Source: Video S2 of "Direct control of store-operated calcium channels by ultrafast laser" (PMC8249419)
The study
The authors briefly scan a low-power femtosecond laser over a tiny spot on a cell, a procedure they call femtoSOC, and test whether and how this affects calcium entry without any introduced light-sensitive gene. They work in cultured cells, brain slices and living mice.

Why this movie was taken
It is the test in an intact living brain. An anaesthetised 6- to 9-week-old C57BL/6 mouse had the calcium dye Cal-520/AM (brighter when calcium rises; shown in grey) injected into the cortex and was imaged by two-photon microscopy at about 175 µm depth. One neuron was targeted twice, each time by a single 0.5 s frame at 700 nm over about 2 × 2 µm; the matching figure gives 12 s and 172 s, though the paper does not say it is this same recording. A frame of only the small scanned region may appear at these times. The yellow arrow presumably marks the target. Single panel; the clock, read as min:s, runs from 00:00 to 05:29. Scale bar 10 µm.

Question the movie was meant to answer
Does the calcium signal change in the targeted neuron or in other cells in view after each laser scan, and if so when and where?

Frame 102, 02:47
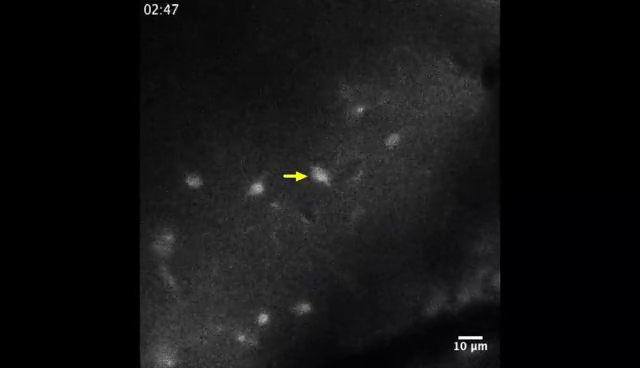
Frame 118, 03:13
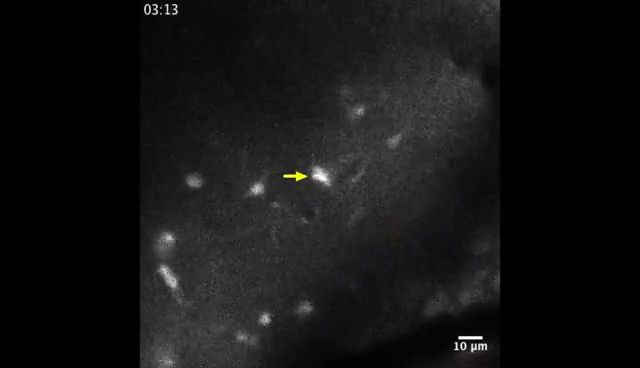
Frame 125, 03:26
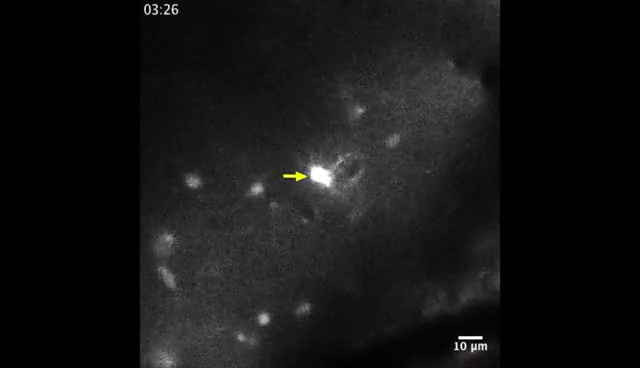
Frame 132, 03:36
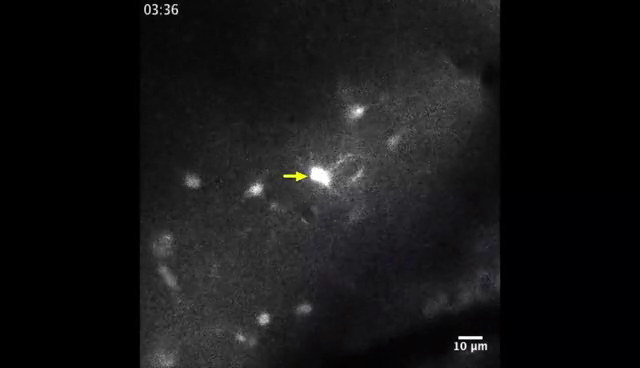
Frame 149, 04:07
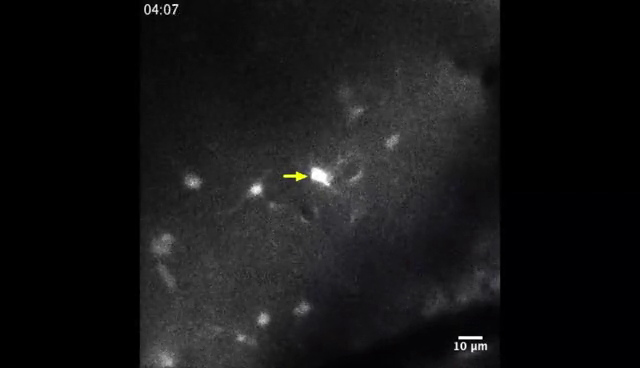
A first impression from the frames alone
Six cells rise within about 35 s, and the distant pair rises before the target's steep step: a possible field-wide state change rather than one laser response. Seen: the elongated cell and round soma jump at 192-193 s, the target steps from partly to largely saturated at 196-200 s, and three nearby somata rise at about 210, 210-220 and 220-227 s. Over most of the rest of the movie these cells are quiet. The distant pair leads the target's step, so that step cannot have caused their rise. Known: in other work, arousal and noradrenaline raise astrocyte calcium across cortex over seconds to tens of seconds. Inference: a shared neuromodulatory event, or a change in anaesthetic depth, could have pushed an already primed target over threshold and also recruited the others. This would weaken the link between the second response and the scan, and would recast the neighbours as co-activated rather than recruited. Chance clustering remains possible.

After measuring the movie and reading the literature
Neighbours brighten after, not before, the targeted cell
After the second laser scan in this one recording the targeted brain cell began to brighten first and 6 of 11 other cell bodies followed over about 40 seconds, so the far pair did not lead the target, but without a sham scan neither the laser nor a change of brain state can be shown to be the cause.

What cannot be settled comes first: no sham scan, scan-free in vivo movie, EEG or drug test exists in these files, so the cause of any rise is untested. What can be checked is whether the rises are real and in which order they come.

They are real. After the second scan 6 of 11 non-target bodies brighten: a round and an elongated cell 69-76 µm away, then four bodies 21-34 µm away. Motion is negligible, and the one global artefact, a dimming at 166 s, has the opposite sign.

The first reader's key step fails. It dated the target by its steep, display-saturating step at 196-200 s. The target had been climbing since about 176-179 s. Fitted onsets are target 175-176 s, round cell 183 s, elongated cell 190 s, near somata 209-219 s; a threshold test gives the same order. The target thus leads 6 of 6 responders. The margin over the round cell is small, and focus recovery after the dimming could shape the early slope. The scan time of 172 s comes from the figure, since no scan frame is visible there.

A strong field-wide event is a poor fit: 5 of 11 bodies show no fast rise, neuropil rises only 1-7%, and onsets spread over 40 s. A weak one is not excluded.

Several results speak against a simple laser account too. The target rose twice without a scan, at about 112 and 152 s. After scan 1 the left soma's fitted onset (18.5 s) precedes the target's (22.5 s), so order there is unresolved. The far pair rises after only one of two scans and before nearer cells; the reversed order is not significant (n = 6, P = 0.21). Clustering of onsets depends on counting (P = 0.001 to 0.13, post-hoc). Sporadically synchronised spontaneous glial surges over about 100 µm are known in anaesthetised cortex (PMC2424136; PMC387267), so the pair may be coincidental.

The source paper plots this. Fig. 7e matches the recording; the orange target trace climbs from the second scan and a grey trace jumps just before its steep phase. Fig. 7f shows widely scattered, overlapping delays. The text credits the scan. Figs S1-S10 were not opened.

By shape alone the single target, with a bushy halo and a process ringing a vessel-like profile, looks more like an astrocyte than a neuron.

Verdict: rises confirmed; 'pair before target' wrong; state-change reading not supported but not excluded; data already plotted.

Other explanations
1. Field-wide neuromodulatory or anaesthetic change driving target and others: about 0.15, not excluded. For: post-hoc clustering, far-before-near order, a 1-7% neuropil rise at 192-200 s, unscanned target rises. Against: the target leads 6 of 6; 5 of 11 bodies show no fast rise (two of these traces are noisy and slow rises would be missed); no motion burst; onsets spread over 40 s, whereas arousal-type astrocyte responses are described as large, widespread and short-lasting.
2. Chance overlap of spontaneous glial events: about 0.45 for the far pair, 0.15 for all. For: sporadic synchronised surges at a mean of about 100-110 µm in anaesthetised cortex, about 33 s long; 10-100 s wide correlations. Slow events also occur outside the scan periods here, in the lower-left pair (110-130 s) and the right soma (about 255 s). Against: published rates are below one per 10 min; clustering P 0.001-0.13.
3. Focus or display artefact for the rises: below 0.05. The 166 s step is a loss; the rises are separate in time and in cells. It may still distort the target's early slope.
4. Cumulative imaging-light stress: about 0.15 as a contributor; background and several somata ramp upward throughout.

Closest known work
Nearest: PMC8249419 (source, opened) - same rises plotted, all read as laser-evoked. What is left as new: only the remark that the distant pair precedes nearer cells, in one scan, which the plotted traces already imply.
PMC2424136 (Takata & Hirase 2008, passages opened): same - sporadic synchronised slow surges in separated astrocytes of anaesthetised cortex, not necessarily the closest cells; differs - spontaneous, rat, no targeted scan.
PMC387267 (Hirase 2004, passages opened): same - AM-dye cortex under anaesthesia, spikes of about 25 s, plateaus of about 160 s, 10-100 s wide correlations; differs - no targeted scan.
PMC4701926 (passages opened): same - laser-evoked, ATP-receptor-dependent calcium spread in vivo; differs - up to 2 W before the objective, about 119 µm/s, embryo.
PMC10110578 (passages opened): same - noradrenaline-linked astrocyte surges; differs - awake or arousal, widespread, short.
PMC10089924 (search abstract only, not opened).

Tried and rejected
Duplicate frames: none. Motion: max 0.4 px, no burst at the rises. Focus or gain step at 166 s: real, wrong time and sign for the rises. Strong field-wide surge: not found, only 1-7%; the same traces do show the 166 s step, so the measure can detect one. Radial wave: not supported (n = 6). Fixed lag across scans: not found. 'Target first after both scans', stated in my first draft: withdrawn, because scan 1 order is unresolved. A weak 24 s event in one lower soma passed the criterion but was treated as noise in the stricter clustering test. The event criterion misses slow rises such as the lower-left pair at 110-130 s. First registration failed, redone in a check. Searches on laser damage and anaesthesia gave nothing closer.

